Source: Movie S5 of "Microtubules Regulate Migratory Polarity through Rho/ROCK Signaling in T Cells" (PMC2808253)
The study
The authors treat cultured T cells with drugs that act on microtubules or on Rho/ROCK signalling, and examine cell shape, polarity and migration on the integrin ligand ICAM-1, using time-lapse films and fixed, stained cells.

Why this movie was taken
It is a close-up, fast time-lapse of one live CCRF-CEM cell (human acute T lymphoblastic leukaemia line) treated with 20 µM nocodazole, which depolymerises microtubules. The cell is on an ICAM-1-coated glass-bottom dish in medium with 10% serum; no added chemokine is mentioned for this set of films. A companion movie shows an untreated cell. Single panel, greyscale transmitted light (it looks like phase contrast; the paper does not say), with no fluorescent marker. One frame per second; the printed clock runs from 0 to 207 s. No scale bar is printed in the frames. The time between drug addition and the first frame is not stated.

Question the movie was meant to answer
How do the cell's outline, surface and position change over a few minutes when its microtubules are depolymerised?

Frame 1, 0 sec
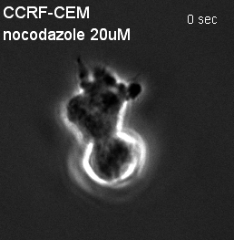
A T cell crawls by coordinating three systems: actin polymerisation that pushes the front out, LFA-1 integrins that grip ICAM-1 on the dish, and myosin II, driven by Rho and ROCK, that squeezes the cortex and pulls in the rear. Microtubules normally radiate from a centrosome, usually behind the nucleus in migrating T cells, and help restrain contraction. In other cells, their depolymerisation releases the Rho activator GEF-H1, raising ROCK and myosin activity. Nocodazole therefore tests what the cortex does without that restraint.

This CCRF-CEM cell is already irregular and unevenly contracted, though the frame cannot show how long the drug has acted. A waist divides it into a rounded lobe, whose strong phase halo suggests a thick, raised body, and a darker, broader lobe that is probably flatter and closer to the substrate. The free end of the broad lobe carries several rounded knobs, one almost detached in outline, and a tapering spike. The knobs look like blebs, where pressure pushes membrane off the cortex, but small actin-rich protrusions could look similar; how fast they swell and retract will help separate these. The spike may be a filopodium or retraction fibre. The waist could be a cortical constriction or simply the junction of spread and raised regions. One frame cannot establish which end leads, or whether the cell is moving.

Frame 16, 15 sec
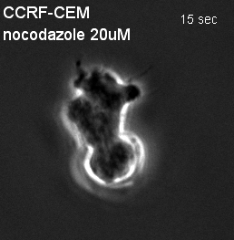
The T cell remodels its knobby end while both lobes hold their places, and one knob there inflates like a bleb. A round knob swells at the base of the tapering spike within about one second, between 4 and 5 s, then stays and elongates along the spike's base. Such sudden, rounded growth favours pressure pushing membrane off the cortex over actin polymerisation, though one event does not exclude an actin-driven protrusion. In the same second the spike pales and its tip reaches slightly farther out; from about 12 s the tip draws back as a dark bead on a thin stalk.

Other knobs between spike and large knob lose their separate outlines, mostly by 8–10 s, and merge into a smoother margin. This fits blebs being taken back as actin and myosin reassemble beneath their membrane. The large knob stays round, but its narrow neck thickens into a broad stump. A fine fibre beside it becomes longer or comes into focus.

The waist shifts slightly toward the rounded lobe. A ring of cortical contraction sliding along the cell would do this, as would cytoplasm passing through the neck into the broad lobe. Leading and trailing ends remain undefined.

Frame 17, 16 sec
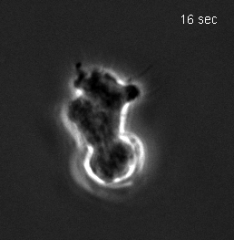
Over this single second the T cell holds its shape: both lobes, the waist, the large knob and the fine fibre beside it keep their outlines, and the cell body does not advance. The one clear change is at the thin stalk, whose beaded tip moves closer to the broad lobe while its base stays put. The bead has been coming in steadily for a few seconds, so the membrane tether or its actin core is probably being drawn in, rather than merely bending or leaving focus.

The quiet second is informative because one second is long enough for this cell to remodel: the knob at the spike's base swelled in about that time. Blebbing here is therefore intermittent, with bursts separated by pauses, as expected if pressure must wait for a local weakness in the cortex. The large knob neither swells nor visibly retracts in this step, so its identity as a bleb remains unsettled.

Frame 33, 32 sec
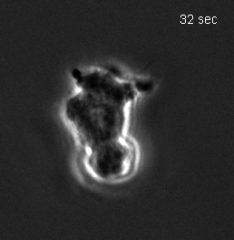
The cell now inflates large, rounded protrusions in quick succession, strengthening the case for blebbing. The first lifts along the broad lobe's free margin at 17 s: membrane rises off the old edge within one to two seconds, leaving that edge visible as a bright line behind it. Beside the old large knob, which is sinking into a smaller, lumpy shoulder, a small round knob then appears at 22 s and lengthens into an elongated bulge by 24 s. Both change little afterwards. A burst of one or two seconds followed by a plateau fits membrane tearing from the cortex, filling with cytoplasm, then stalling as pressure drops locally or actin rebuilds beneath it. Very rapid actin-driven extension is less likely but not excluded. The thin stalk's bead meanwhile is drawn in and thickens into a stubby knob.

At the opposite end, the rounded lobe's dark interior narrows and shortens, and the broad lobe widens slightly near the waist. Cortical squeezing could be driving cytoplasm through the waist and helping to pressurise the blebbing end, although changes in lobe height could contribute. That contraction is probably myosin-driven, but myosin is not visible here. The cell remodels without clear net displacement.

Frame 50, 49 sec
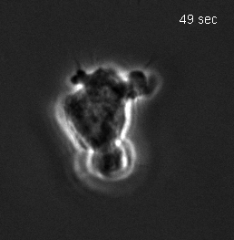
The cell is blebbing repeatedly at its knobby end, with fresh bulges arising on or beside older ones. A second knob buds next to the stubby one between 35 and 38 s. Across the free margin, a rounded bulge swells at the base of the elongated protrusion between 40 and 43 s, then a pale, smooth-edged bulge expands beyond that protrusion between 46 and 49 s. Rapid, rounded inflation and a pale, probably organelle-poor interior favour pressure-driven blebs over actin-driven extension. Each new one probably opens where the cortex is weak or not yet rebuilt. The fainter bulge along the free margin meanwhile merges into the cell body.

The rounded lobe shrinks more gradually, as the waist tightens and slides slightly toward it and the broad lobe widens. This strengthens the case for cortical squeezing that pushes cytoplasm toward the blebbing end, although lobe height remains unseen. Shape change still outpaces displacement: blebbing has not become clear forward crawling.

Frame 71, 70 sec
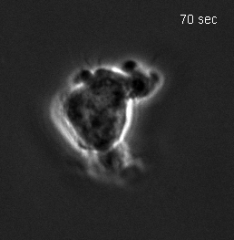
The rounded lobe is collapsing. Its halo, which had already fallen to about half its starting strength by 49 s, fades further to about 60 s, suggesting continued loss of height, and from 63 s its smooth outline becomes a ragged fringe with a small irregular flap to one side. A faint straight fibre runs outward from the lobe where the flap appears, so membrane there may still be tethered to ICAM-1. Meanwhile the broad lobe's neighbouring end fills out into a smooth, rounded contour. This supports the earlier idea of cytoplasm being squeezed through the waist, probably by myosin-driven cortical contraction, leaving folded, slack membrane behind. The remnant could instead be settling and spreading, with the flap an actin-driven ruffle; tilting out of focus could also dim the halo.

The opposite end keeps blebbing. The pale bulge's tip darkens by 52 s, consistent with cytoplasm filling or thickening it, then shrinks a little by 70 s. A new round knob inflates beside it between 60 and 63 s, mostly within two seconds, and persists, while the paired knobs across the margin partly merge. The broad lobe's sides barely shift, so the cell is redistributing its contents rather than crawling.

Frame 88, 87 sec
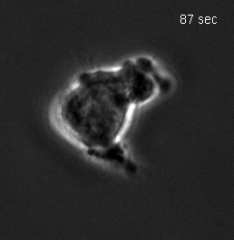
The T cell is gathering the collapsed lobe into a small tail while blebbing concentrates at the opposite end. From about 81 s, the ragged remnant condenses into a dark, beaded strip with a tapering tip, drawn closer to the cell body. This weakens the idea that it was spreading on ICAM-1 and favours contraction that crumples slack membrane and cortex, perhaps with residual adhesion at the tip, although part of the darkening may be a change in focus. A small knob appears beside the waist between 73 and 76 s, probably a bleb, and later joins this strip.

At the blebbing end, a second round knob appears beside the first by 73 s, and another pushes outward between 76 and 78 s, then persists on a neck. The stump beneath them broadens, as if cytoplasm were following, while the knob across the margin sinks into the body. Both ends now shift the same way, but the main body barely moves, so this is polarised reshaping rather than established crawling.

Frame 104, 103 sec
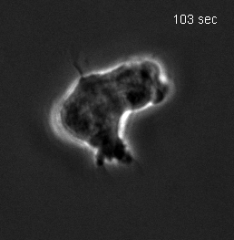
The T cell is converting its cluster of blebs into one broad protrusion. The knobs lose their separate necks and blend into a smooth, rounded contour as the stump behind them widens. The farthest knob stays distinct until about 100 s, then broadens against the protrusion by 103 s. The outermost reach hardly grows, so the cell is mainly filling in between blebs, probably as cytoplasm follows and actin rebuilds a cortex beneath them.

At the opposite end, the crumpled tail draws closer and thickens into a compact clump with short prongs. The adjoining body tapers into it, losing the rounded boundary at the old waist. Continued rear contraction would explain this, and could help supply the protrusion.

Where the knob across the margin has sunk to a sharp corner, thin fibres become clearer, with another at the tail tip. They are probably retraction fibres still held on ICAM-1, although focus may affect their visibility. The far flank stays almost in place, so translocation remains unproven.

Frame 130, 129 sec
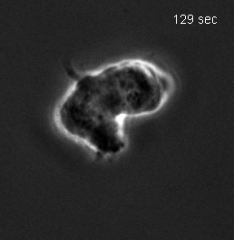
The T cell is rounding its bleb-built protrusion while pulling in its tail. Between 107 and 112 s a pale bulge swells over the cleft beside the farthest knob, after which the end fills into one broad dome. Curved lines persist inside the new edge through 129 s. They are probably remnants of the old cortex, left behind when membrane lifted off it, which supports pressure-driven blebbing, though overlapping membrane folds could look similar.

The tail's prongs shorten, mostly by 116 s, and its clump sinks into the body. At 121–122 s a small round knob pops out of the tail's edge, then shrinks into a tag by 129 s. Its quick, rounded growth suggests a bleb, so pressure can still escape at the contracting rear as well as at the dome. The inner bend sharpens as the dome fills out, and the far flank shifts slightly inward. Myosin-driven contraction probably continues, but the dome's outermost reach barely advances, so the cell is compacting more than crawling.

The fibre at the opposite corner thickens and bends while staying attached to the cell, perhaps as its tension relaxes or as it leaves focus. Granules become clearer inside the dome, from organelles entering or a focus change.

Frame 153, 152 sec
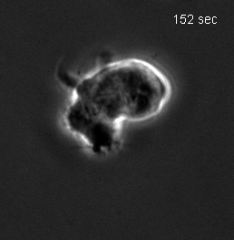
The T cell is now contracting the whole region behind its dome, as the far flank begins to buckle. That flank was smooth and convex at 129 s. It draws inward, most clearly from about 140 s, and becomes ragged with a notch below the fibre-bearing corner. The notch faces the inner bend, so a new waist may be forming between dome and rear. The rounded lobe crumpled in much the same way, which suggests myosin-driven contraction is repeating nearer the dome, although a loss of height could contribute.

The tail condenses into a narrower dark clump. A small knob pushes out by 133 s and draws back, then short prongs appear by 144 s, probably folded membrane or adhesive remnants. The dome rounds further and its inner arcs fade, consistent with old cortex being dismantled. Its inner side swells slightly, but its farthest edge does not advance, so contraction still outpaces crawling. A faint knob appears beyond the dome's outer margin by 140 s and persists, perhaps an out-of-focus bleb.

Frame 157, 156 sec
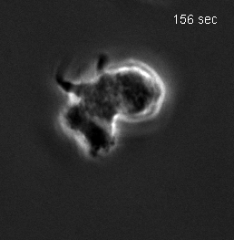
The T cell probably keeps the waist that was already forming between its dome and crumpled rear, but these 4 s do not show it tightening. The notch below the fibre-bearing corner looks deeper, a paler band sets the dark rear apart from the dome, and the margin between that corner and the outer knob turns from convex to concave. However, these changes arrive mainly in two one-second steps, at 153 and 156 s, when the whole cell's appearance changes at once. A change of focal plane explains that better than contraction, which had been drawing the flank in gradually before.

The new plane still reveals structure. The notch and inner bend face each other across a narrowed neck, as a band of myosin-driven cortical tension would produce. The outer knob becomes a distinct short projection and the corner fibre sharpens with it, so both probably lie at a similar height; they may be membrane remnants anchored on ICAM-1, with the margin stretched concave between them. The dome's edge splits into nested contours, so its apparent inward shrinkage is uncertain. There is no forward advance.

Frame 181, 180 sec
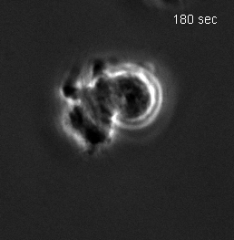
The T cell is rounding its dome into a near-sphere while the rear is drawn into a narrower, folded mass. Focus stays steady through this interval, so the gradual changes are real reshaping. The dome's angular edge becomes a smooth arc by 168 s and bulges over the inner bend, which tightens into a sharp cleft. Its nested rims become concentric with it, but they are phase fringes and do not measure how thick the dome is.

From about 168 s, curved parallel bands appear between notch and cleft. They are probably folds in cortex and membrane, as expected if myosin-driven contraction is gathering the surface at the new waist; cytoskeletal bundles are possible but cannot be identified here.

The fibre-bearing corner holds until about 172 s, then draws inward as a dark knob, suggesting its hold on ICAM-1 weakens. A small pale knob appears on the dome by 168 s and persists, probably a new bleb. The dome's far edge and the rear flank both move slightly inward, so the cell compacts without crawling.

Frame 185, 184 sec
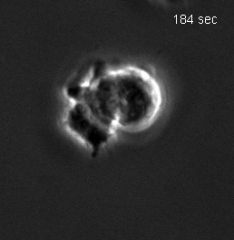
The T cell probably keeps the same contracted shape over these 4 s; its neck, crumpled rear and dome margin stay in place, while most of the apparent change comes from focal shifts. The view changes sharply at 181 s, is nearly back to its 180 s appearance by 183 s, and changes again at 184 s; a real contraction would not undo itself so completely. The dome's nested rims follow these shifts, separating at 181 s, closing up by 183 s and merging into one broad edge at 184 s, so their spacing says little about dome height.

The shift does reveal three-dimensional structure. As the rear spike sharpens, the knobs on the opposite margin blur, so they probably lie at different heights, and the spike need not have grown. Granular cytoplasm now appears on both sides of the inner cleft, while a pale arc from notch to cleft sets off the dark, folded rear. The earlier parallel bands are less distinct at 184 s, leaving cortical folding plausible but unproven. Sustained myosin tension could hold this shape, but no new contraction, blebbing or crawling is clear.

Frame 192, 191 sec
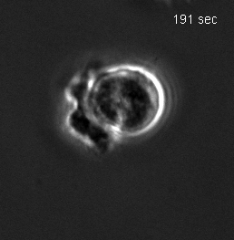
The T cell probably has not changed its two-part form: a rounded main body with a crumpled, dark rear pressed against one side. What changes is mostly the height being viewed. The shift occurs in steps, mainly from 184 to 186 s and again near 190 s, between stretches in which the cell looks nearly still. In this plane the pale arc from notch to cleft joins a smooth rim, so the body looks like a sphere continuing behind the cleft.

If this plane cuts the body away from the dish, the cell would be rounded there and more folded at the level of its rear and adhesive remnants. That is what tension in a cortex around enclosed cytoplasm would produce, with the rear mostly folded cortex and membrane. Myosin could be maintaining that tension, but the sphere's apparent widening is not evidence of swelling, and the inner cleft's shorter reach is not evidence that the waist has opened.

The rear spike loses its beaded tip and looks like a blunt stub, which defocus can explain without retraction. No new bleb inflates, and the cell does not crawl.

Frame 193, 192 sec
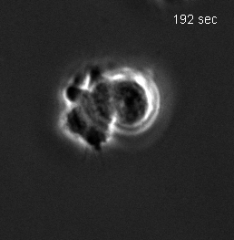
The T cell probably has not remodelled much in this one second. Its whole appearance changes at once, from dome rim to rear knobs, which points to a jump in focal plane rather than a cortical event, so the dome's apparently smaller outline is not evidence of shrinkage.

The new plane resembles the view of about 10 s ago. The cleft again reaches deep between the dome and a granular middle region, with the dark, knobby rear beyond, so the smooth sphere was a view of the same cell at another height. The waist has therefore lasted through the focal shifts, and the rear spike, whose dark tip is visible again, has not clearly retracted.

Faint curved bands reappear between notch and cleft, much as before the focus shifts. Their return makes lasting folds in membrane and cortex more plausible, as expected if myosin-driven tension holds the waist gathered, though internal structures remain possible. The knobs at the fibre-bearing corner also persist, with no clear new bleb or crawling.

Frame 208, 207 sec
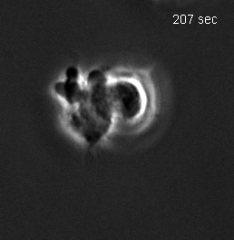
The T cell resumes blebbing, now at the fibre-bearing corner beside the crumpled rear rather than on the dome. The corner changes little until 197 s. From 198 to 200 s its dark knobs form an elongated column with a fine fibre beyond it, and the neighbouring knob is a broad, rounded cap; focus shifts in the same steps, so their true growth is uncertain. By 201 s a round bead stands out at the column's end, where the fibre begins. The bead stays as the fibre fades, perhaps membrane gathering along a tether. The clearest new bleb swells from the column's outer side, from a hint at 205 s to a full bulge at 207 s, while focus is steady. Pressure from the contracting rear is probably escaping where the cortex is locally weak.

The rear's dark patches fade and its tip tapers to a point with fine fibres, probably still held on ICAM-1, though focus contributes. The waist persists and the dome does not advance. Over the whole movie, the cell's centre shifts by about a fifth of its starting length, nearly all before 130 s, while the cell contracts and blebs at shifting sites without sustained crawling. That is consistent with high cortical contractility, though myosin was never imaged.

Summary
T cell shape depends on actin and myosin II tightening the cortex, Rho and ROCK setting that tension, and LFA-1 holding ICAM-1. In dendritic cells, local microtubule loss triggers contraction through RhoA and its activator Lfc, the mouse GEF-H1 (PMC7265309). This nocodazole-treated cell behaves as that predicts, though none of these molecules is visible here.

At 0 s a waist separates a raised, rounded lobe from a knobby broad lobe. A first knob inflates at 4–5 s, and more follow from 17 s, each mostly within 1–2 s, while the rounded lobe shrinks. That lobe collapses by 70 s and crumples into a tail by 87 s, probably after its cytoplasm was squeezed through the waist. The blebs merge into a broad protrusion by 103 s and a dome by 129 s. The flank behind then draws in, and a second waist is clear by 156 s. By 180 s a rounded dome sits beside a folded rear. Blebbing resumes beside that rear at 200–207 s.

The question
The movie answers this partly. For this one cell the outline changes greatly: from two lobes (0 s) to a bent, compact body (129 s), then a near-sphere beside a crumpled rear (180 s). The surface blebs repeatedly at shifting sites, while collapsing regions become ragged and folded. Position changes modestly: as the collapsed lobe's ground is vacated, the cell's centre shifts toward the blebbing end by about a fifth of the starting length, nearly all before 130 s, and no sustained crawling follows. Focus jumps at 153, 156 and from 181 s make size changes across them unreliable. The untreated cell in the companion movie instead keeps one thin, spiky leading edge and a tapering rear, shows no comparable round blebs, and advances its front by roughly 30% of its length in about 70 s. With one cell of each and no pre-drug state, nocodazole cannot be shown to cause the difference.

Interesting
1. A waist constricts one end, disappears, and another forms nearer the dome within about 150 s. This could be an oscillating or travelling cortical contraction; nocodazole-treated dendritic cells in channels also oscillate, in their direction of travel (PMC7265309). Confidence that two waists formed is fairly high; confidence in a rhythm is low. Longer films with labelled myosin light chain, with and without a ROCK inhibitor, would test it.

2. Blebs inflate in 1–2 s, against roughly 10–30 s described for other cells (PMC4632591), and several join one dome rather than each retracting fully (87–129 s). High pressure could explain the speed, and cytoplasm may fill the blebs before their cortex contracts. The speed and merging are clear; the mechanism is moderately likely. Membrane and F-actin markers imaged in three dimensions would test whether the old cortex breaks down beneath them.

3. Fine fibres persist at the contracted corner and tail (103, 129 and 207 s). Residual LFA-1 adhesion there may hinder translocation, or weak grip under the dome may prevent blebs from becoming steps. Confidence is low. Interference reflection imaging, LFA-1 staining and LFA-1 blockade would separate these possibilities.

